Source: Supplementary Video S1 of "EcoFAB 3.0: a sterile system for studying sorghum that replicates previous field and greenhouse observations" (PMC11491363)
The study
The authors build EcoFAB 3.0, a sterilisable polycarbonate chamber with separate shoot and root compartments joined by a silicone gasket, and grow sorghum (BTx430 wild type and an engineered line overproducing 4-hydroxybenzoic acid) in it for up to about four weeks.

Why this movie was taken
To test root imaging in the device. The root compartment (about 2 litres, soil-filled, kept dark by an opaque holder) has an oval, clear, angled polycarbonate window, glued on and sealed with silicone around its edge. It is placed against a photo scanner, so each image is a view through the window. There is one panel, in ordinary colour, with no fluorescent marker. The file has 302 frames but only about 20 distinct images, so each is probably held for many frames. Genotype, scan interval, total duration, scale and image orientation are not stated in the main text; no clock or scale bar is visible in the first and last frames.

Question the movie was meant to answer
What can be seen of the roots and soil through the window, and how does the view change over time?

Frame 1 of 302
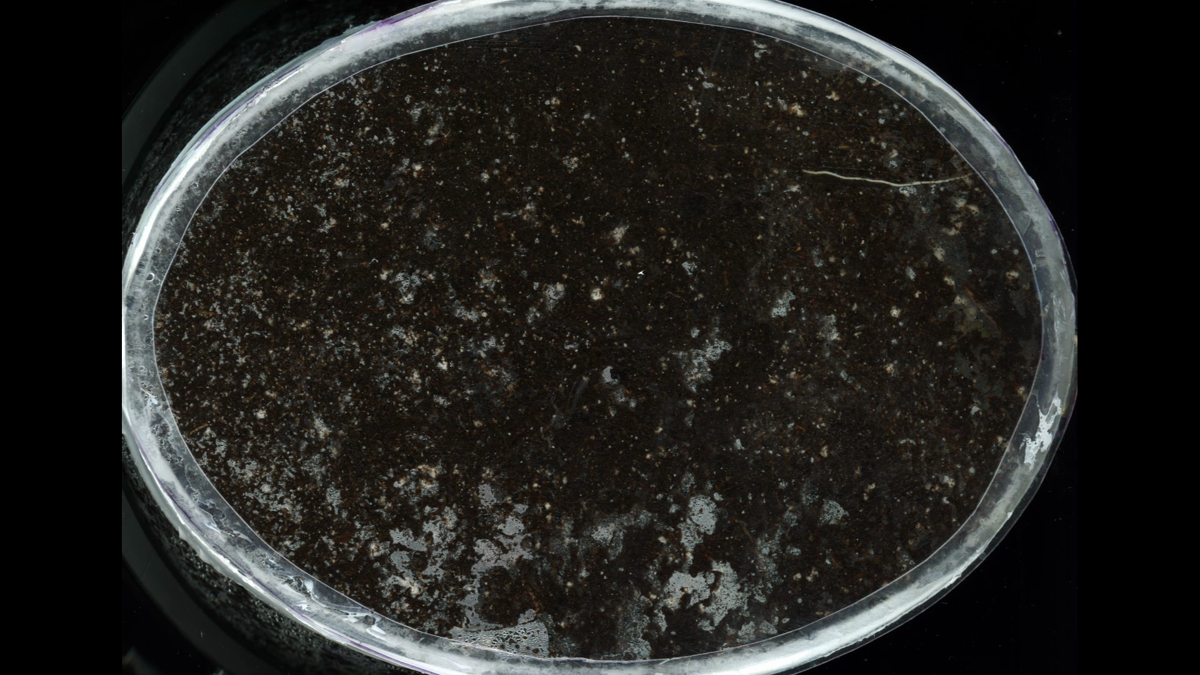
The system is a sorghum root system foraging through soil in a closed, dark chamber, seen only where roots press against the clear wall. In grasses like sorghum, a seminal root and later crown roots supply the main axes. Each axis lengthens only near its tip, where the meristem makes cells and the zone behind it expands them, pushing the root cap through pores. Root hairs and laterals then form on tissue that has stopped elongating, enlarging the surface for water and nutrient uptake. The angled window should intercept roots growing downward under gravity, so repeated scans can test when axes arrive, how they extend and whether they branch.

At this point the soil face is almost uncolonised. A single thin, pale, gently wavy root runs inward from the window margin and ends in the soil, with no laterals resolved. Its pallor suggests young tissue, and its free inner end is probably the tip, although one image cannot show growth direction, and the root may instead dip out of view there. The dark, fibre-flecked matrix looks moist and rich in organic matter. Grey patches, some beaded, are probably air gaps with condensation where soil has lost contact with the window. More roots may lie hidden behind.

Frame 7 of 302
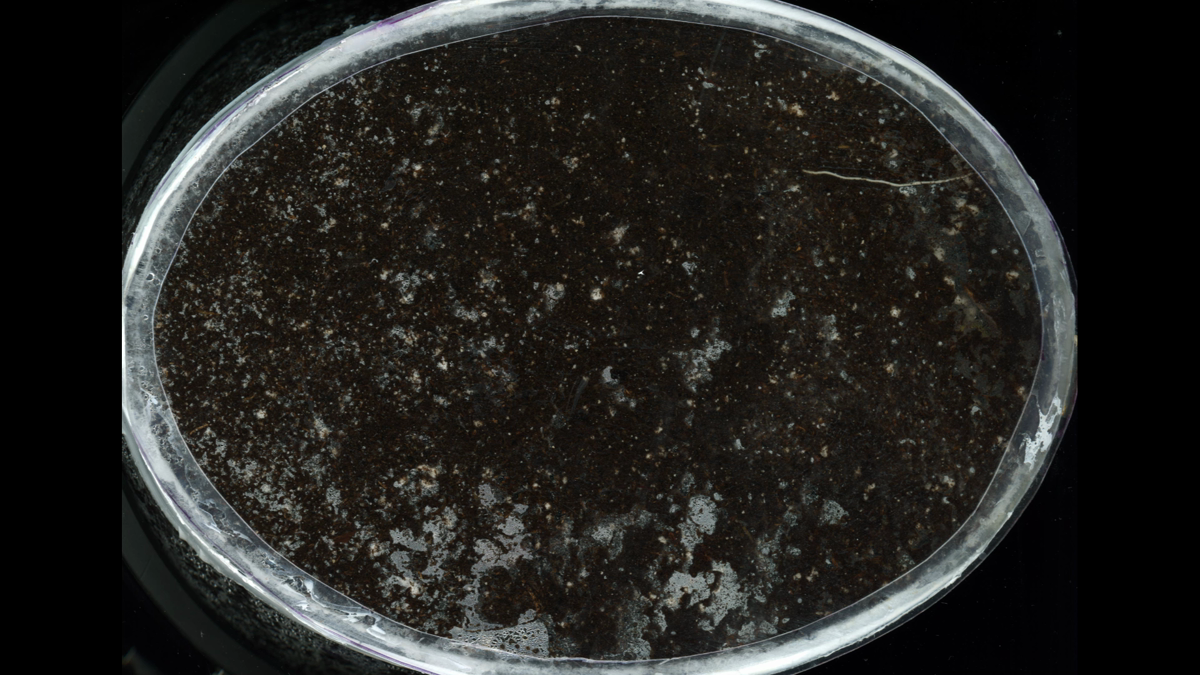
The root shows no growth over this interval: its inner end stays beside the same soil particles, its gentle bends are unchanged, and no lateral or second axis has appeared at the window. The soil is equally static, with the grey patches that are probably air gaps keeping their outlines, so nothing suggests wetting, drying or settling.

This stillness probably says little about the plant, because these frames are most likely one scan held on screen, with almost no biological time passing. It therefore cannot show whether the root has stopped elongating, nor whether its inner end is a growing tip or the point where it dips out of view. The next distinct scan can begin to test this: an advancing inner end would identify the tip, while a fixed end would leave arrest or growth away from the window as possibilities.

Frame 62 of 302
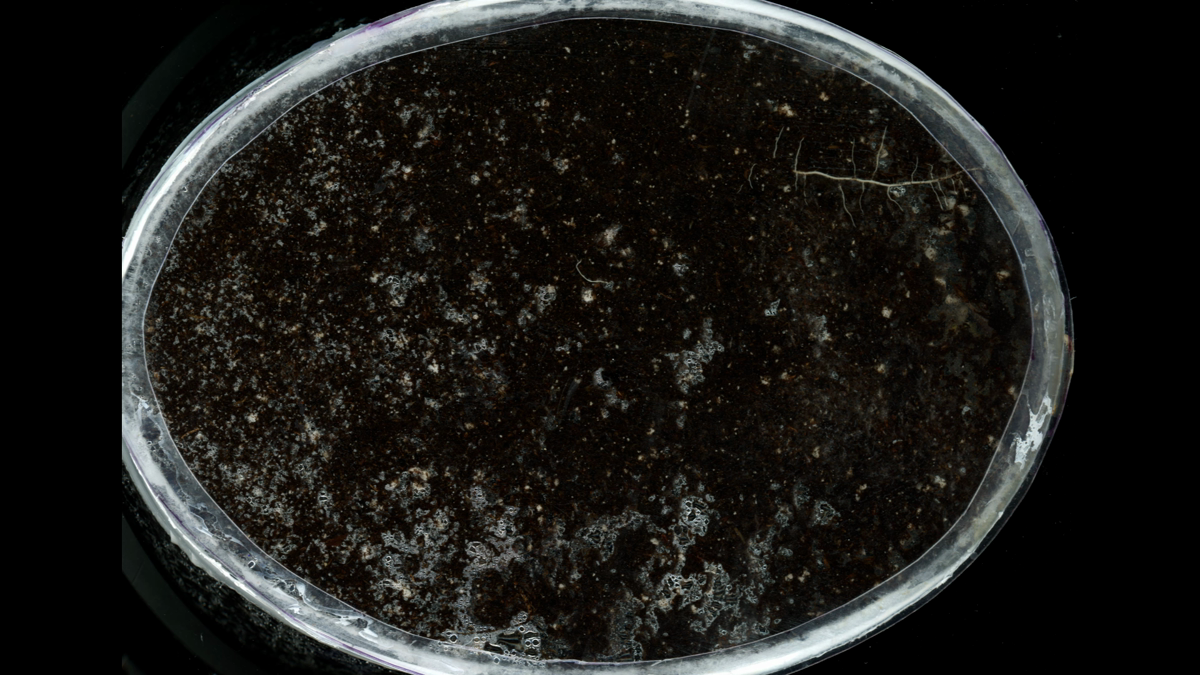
The root has shifted from axial exploration to branching: about ten fine laterals now leave both sides of the formerly bare axis. In cereals, laterals start mainly from pericycle divisions, with endodermal contribution, then push out through the cortex. Each brings its own meristem, so uptake surface multiplies along soil already reached. Their uneven lengths suggest staggered emergence or different growth rates, and their spread to both sides fits the weak gravitropism typical of young laterals.

The main axis's visible inner end has not advanced relative to nearby soil. Short root segments have appeared just beyond it, so the axis probably continues behind the soil and sends laterals back to the window; the first note's guess that this end was the tip now looks less likely. A separate curved root near the centre has unknown parentage.

The grey gaps now contain rounded, ringed outlines, probably water droplets or films trapping air, suggesting that moisture has redistributed at the window.

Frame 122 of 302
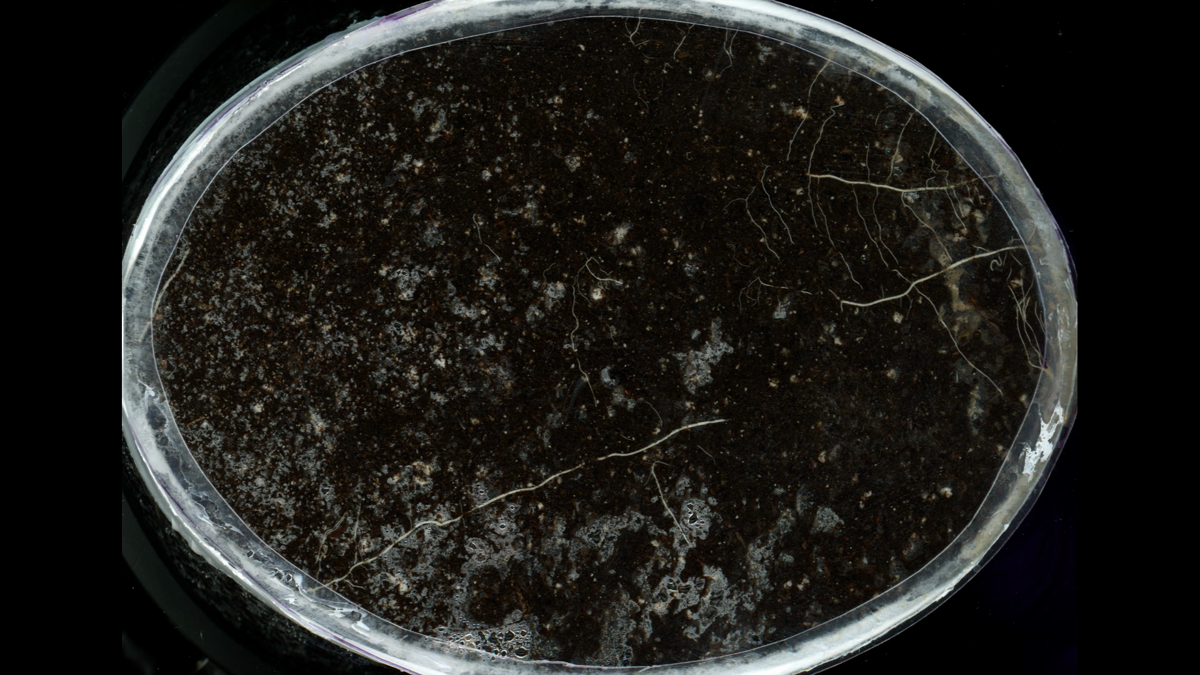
The root system is now colonising in two ways: new axes reach fresh soil while older ones fill in behind them. A second thick axis has entered below the first, already carrying laterals, and a long, largely unbranched axis crosses the lower soil. Its bareness suggests recent elongation, since laterals form behind the growing zone; the few short branches it has lie near the window margin, so that end is probably the older. It could continue one of the upper axes behind the soil, but no connection is visible. A short thick root has also appeared along the far margin.

Laterals on the first axis have lengthened very unevenly. Most of those that can be followed are about two to three times longer and one is nearly six times longer, so their own meristems have been active, yet one on the upper side has not lengthened at all. The axis's visible inner end remains beside the same soil, strengthening the view that it dips out of sight there. The central root has also extended and branched.

Fine roots have appeared along the upper margin and bundled beside the window edge, where the wall probably deflects them and gaps ease penetration. Pale patches near the second axis have become more distinct, perhaps from local changes in moisture or soil contact.

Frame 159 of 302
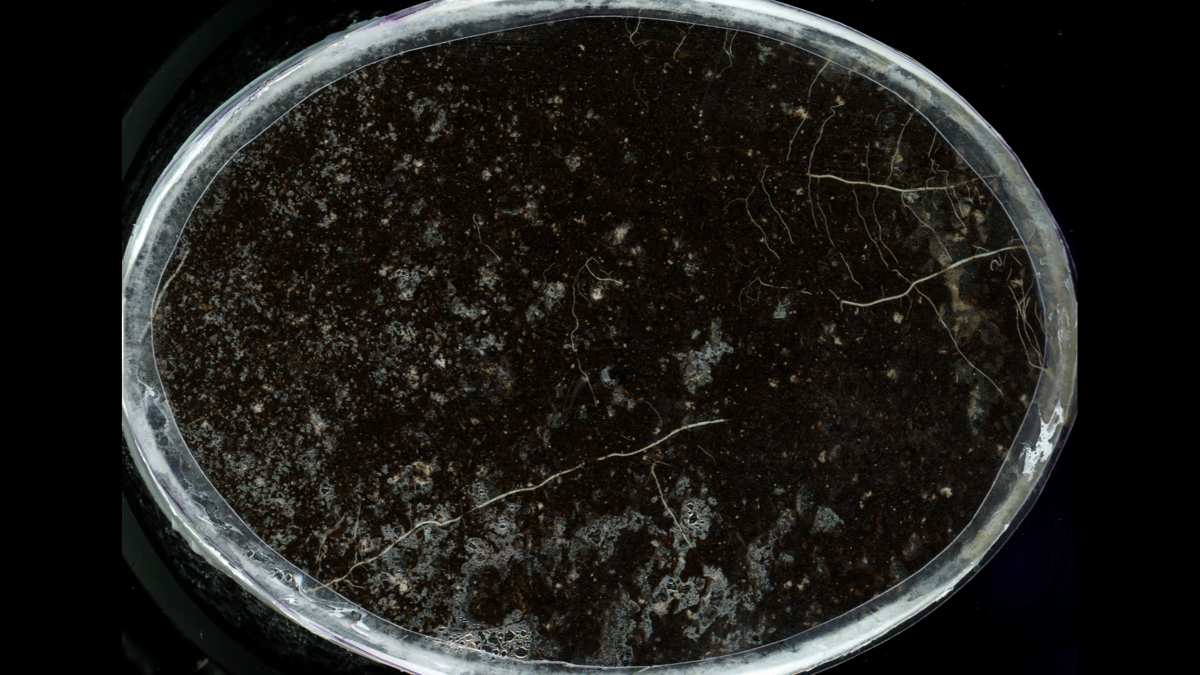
The root system shows no growth or new branching over this interval. Laterals on the two upper axes end beside the same soil particles, the central root keeps its length and branches, and neither visible end of the long lower axis has moved. The root hugging the opposite window edge, already there in the previous frame, is also unchanged. Air gaps and the pale patches near the second axis keep their outlines, so there is no sign of wetting, drying or settling either.

Such complete stillness extends even to the finest soil texture, which differs from one true scan to the next, so these frames hold the same scan and no biological time passes between them. The stillness is therefore not evidence of arrest, from drought or any other cause. The suggestion that the lower axis was recently elongating remains untested, as does its growth direction.

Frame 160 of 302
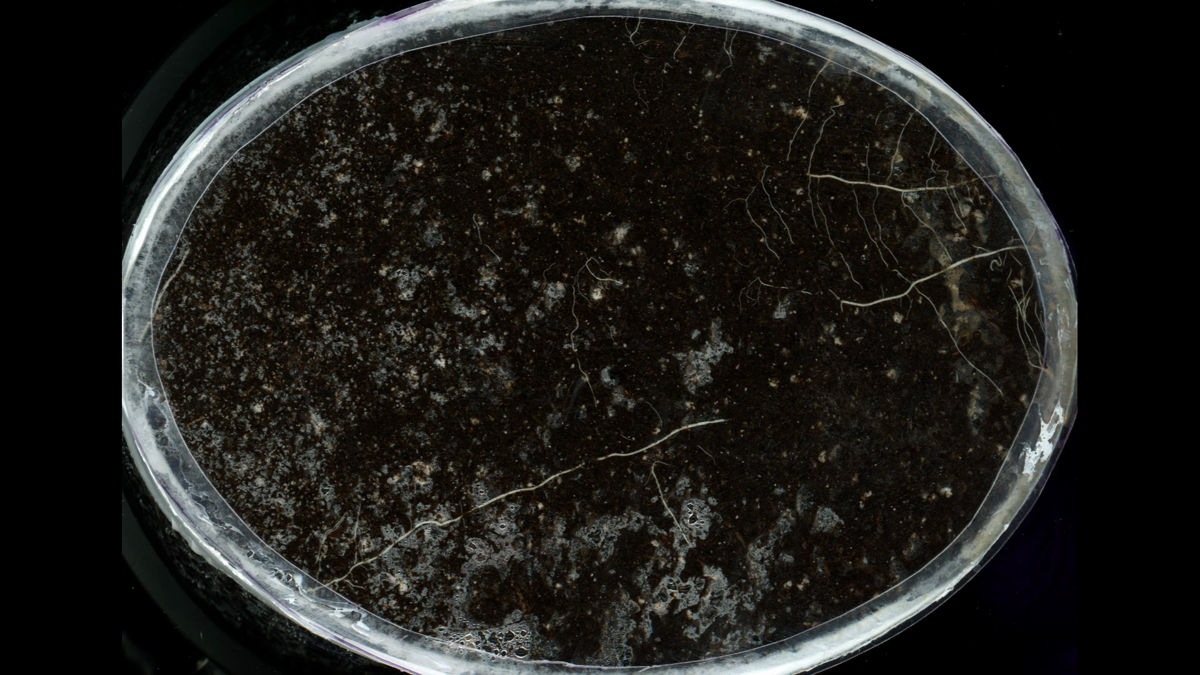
The root system shows no detectable growth, branching or loss of roots between these consecutive frames. The longest lateral descending from the second axis ends beside the same soil particles, the fine roots bundled at the window edge keep their curves and spacing, and the near end of the long lower axis has not moved. The air gaps and the pale patches around the second axis also keep their outlines, so the soil gives no sign of wetting, drying or settling.

This is most likely the same scan still being held, so the stillness says nothing about whether the root meristems are active. Which roots are still elongating, and which end of the lower axis is its tip, can only be judged from the next distinct scan.

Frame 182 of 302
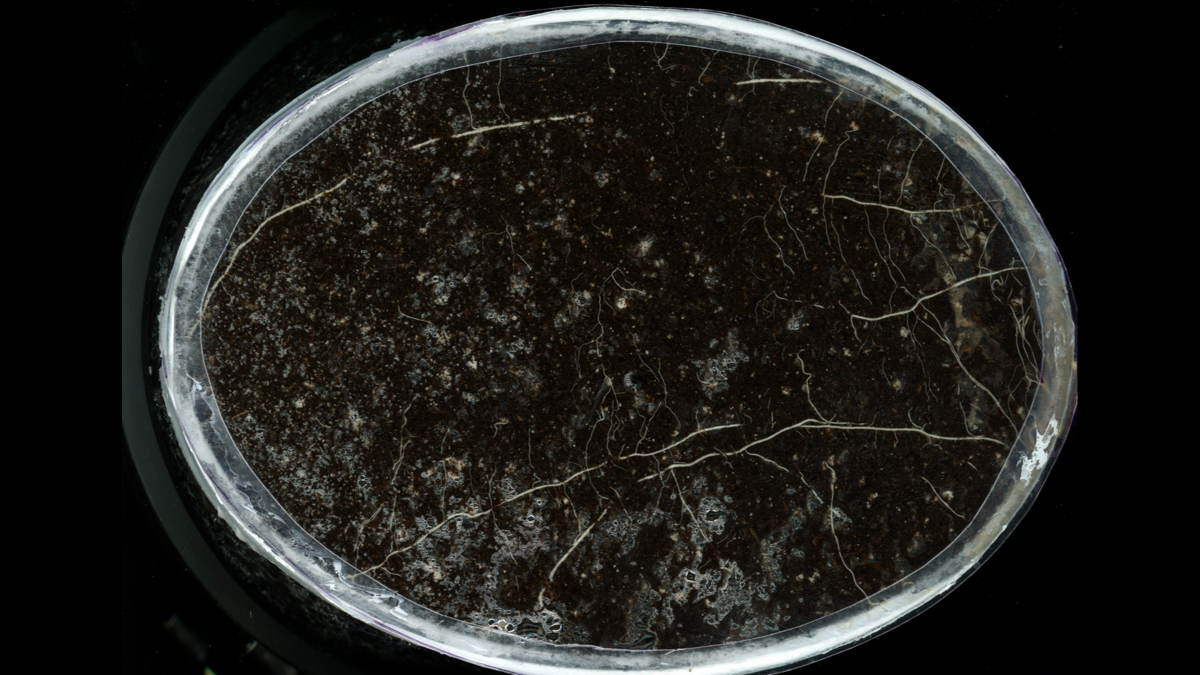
The root system has resumed colonising on a larger scale, so the earlier stillness was indeed a held scan rather than arrest. A new thick axis crosses the lower soil from the window margin, already bearing laterals, and other thick segments have appeared along the upper edge and near the bottom. They are probably crown roots, though their origins are hidden. Partway in, this axis looks like two roots: a straight one from the margin ends against a curved one that dips into the soil beside it.

The root at the opposite margin is now visible over about three times its former length, with a few fine laterals near the margin and one at its inner end. A lateral there makes that end unlikely to be a growing tip. The nearest thick segment along the upper edge lies in line with it, so both are probably stretches of one arching axis that dips behind the soil between them.

Neither visible end of the long lower axis has moved relative to the soil, but fine roots now line it. These probably include its laterals, which would fit maturing tissue. Fine roots around the central root have also multiplied.

The followed laterals on the first axis have not lengthened measurably: they may have stopped or left the window. The second axis is still branching, and its longest lateral now reaches the window edge with another lateral alongside. New growth therefore combines new axes in sparsely rooted soil with infilling around younger ones.

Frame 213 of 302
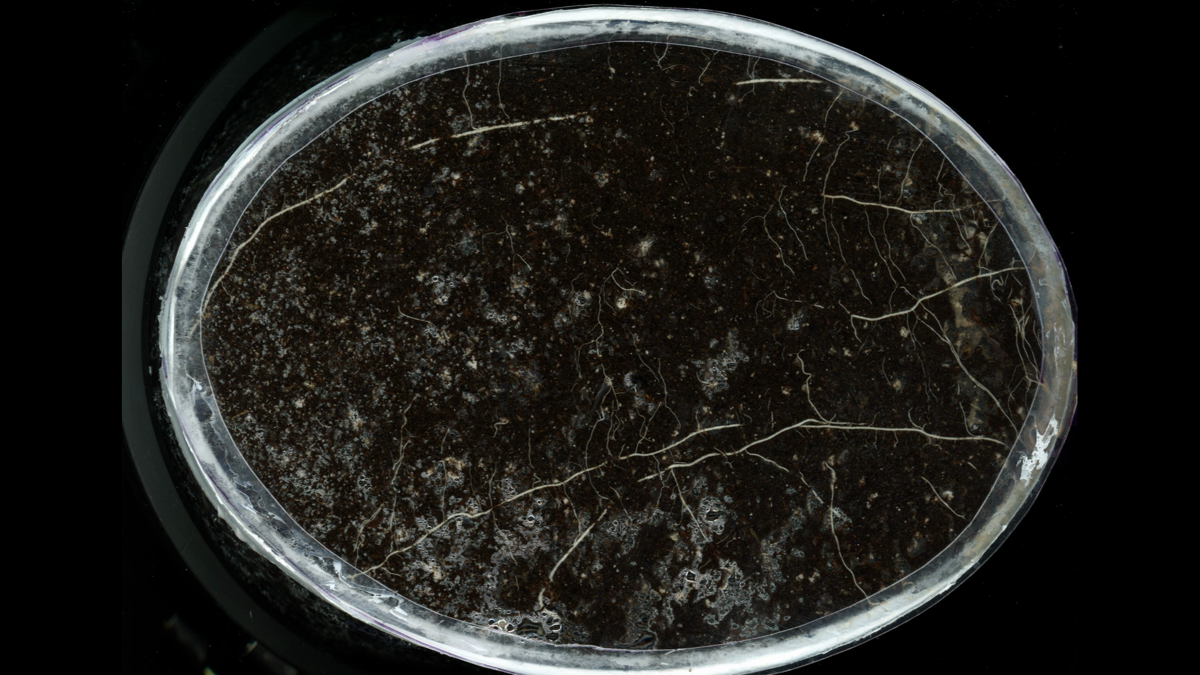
The root system shows no detectable growth, branching or loss over this interval. The root arching in from the far margin still ends beside the same soil particles, the gap between it and the thick segment in line with it is still covered by soil, and no new laterals have emerged on either piece. The laterals of the two upper axes, the branched axis in the lower soil and the fine roots around the central root also keep their lengths, and no root has browned or shrunk. The air gaps and trapped films hold their outlines, so the soil shows no sign of wetting or drying.

A living root system and its moisture stopping together is most simply explained by one scan still being held. The pause is therefore not evidence that the meristems have arrested, and it leaves open whether the first axis's laterals have stopped or grown out of view.

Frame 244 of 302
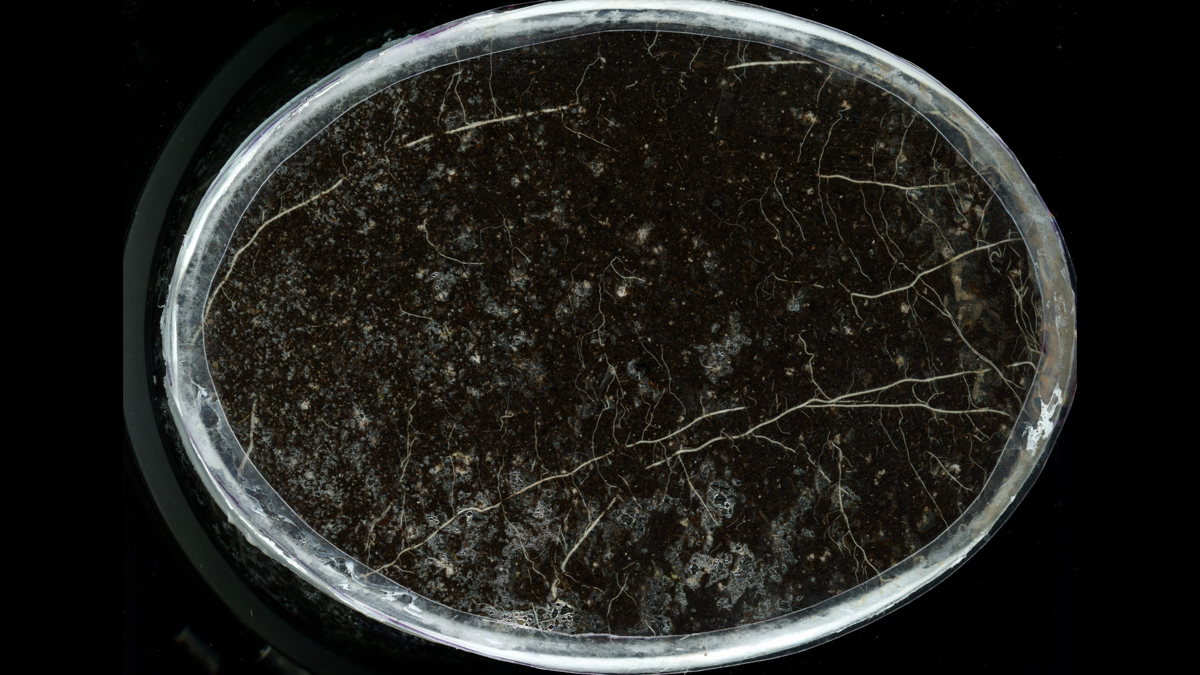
The root system is growing again, adding thick roots and many fine laterals around routes it already occupies. A thick root now runs from near the margin to the dip in the curved axis of the lower soil, where that axis had disappeared into the soil one scan earlier. It has about the same width and lines up with the dip, so it may be the hidden stretch of that same axis, now against the window. A separate root following the same channel cannot be excluded. A second, short thick root has entered at the far margin.

The straight root beside the curved axis now carries a long lateral reaching toward the window edge, and the neighbouring descending root has gained fine laterals near the margin, showing new lateral meristems at work. Fine roots have also multiplied along the upper edge.

Laterals on the first axis again end beside the same soil, which favours arrest or growth out of view. The arching root from the far margin has not advanced either, but short laterals have emerged along it, one at its inner end has lengthened, and a fine root now crosses the gap to the segment in line with it. This fits a maturing axis that continues behind the soil rather than one ending there. Some bubble outlines in the lower gaps have changed, probably through moisture redistribution.

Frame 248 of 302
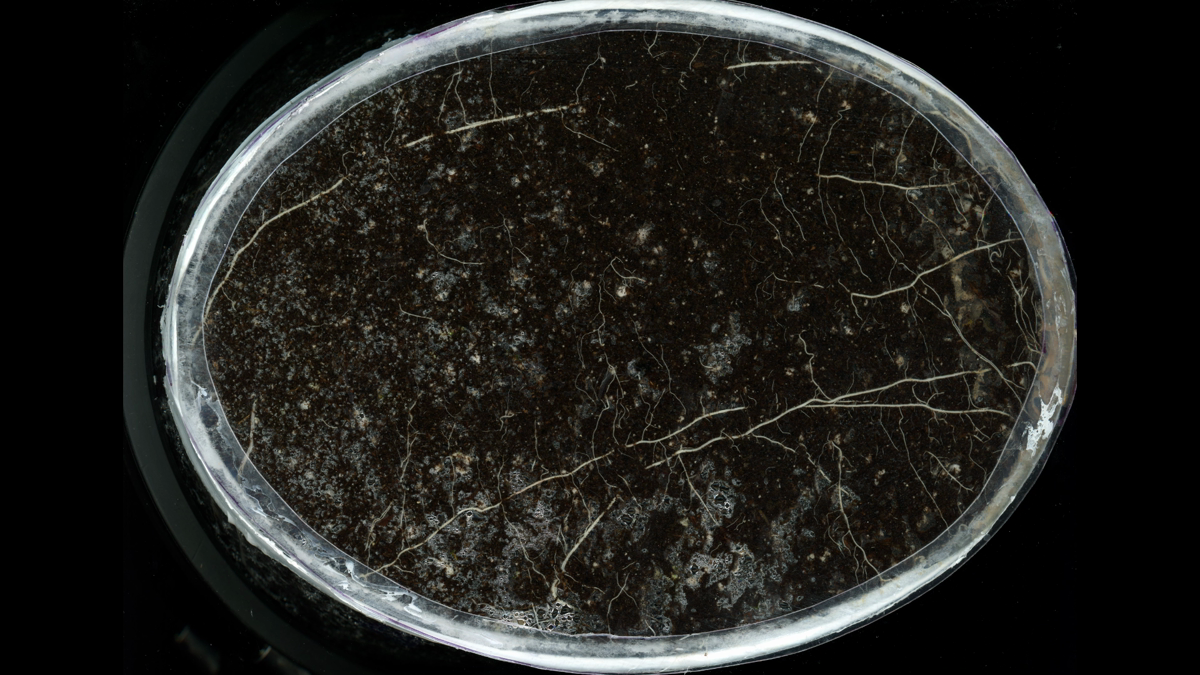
The root system shows no detectable growth, branching or loss over this interval. The newly visible thick root still meets the curved axis at the same dip, the fine laterals near that junction keep their lengths, and the long lateral reaching toward the window edge ends beside the same soil particles. The ringed bubble outlines in the lower gaps, which had changed with the last new growth, are also fixed, so moisture at the window has not visibly redistributed.

Roots and water films stopping together again points to one scan being held, so meristem activity cannot be judged here. The view also cannot settle how the thick roots at the junction are related. The newly visible root runs into the curved axis without an obvious step in width or direction, which favours one continuous root, while the straight root just below ends against its side and is probably a second axis passing behind it. Tissue continuity is not resolved at either meeting point.

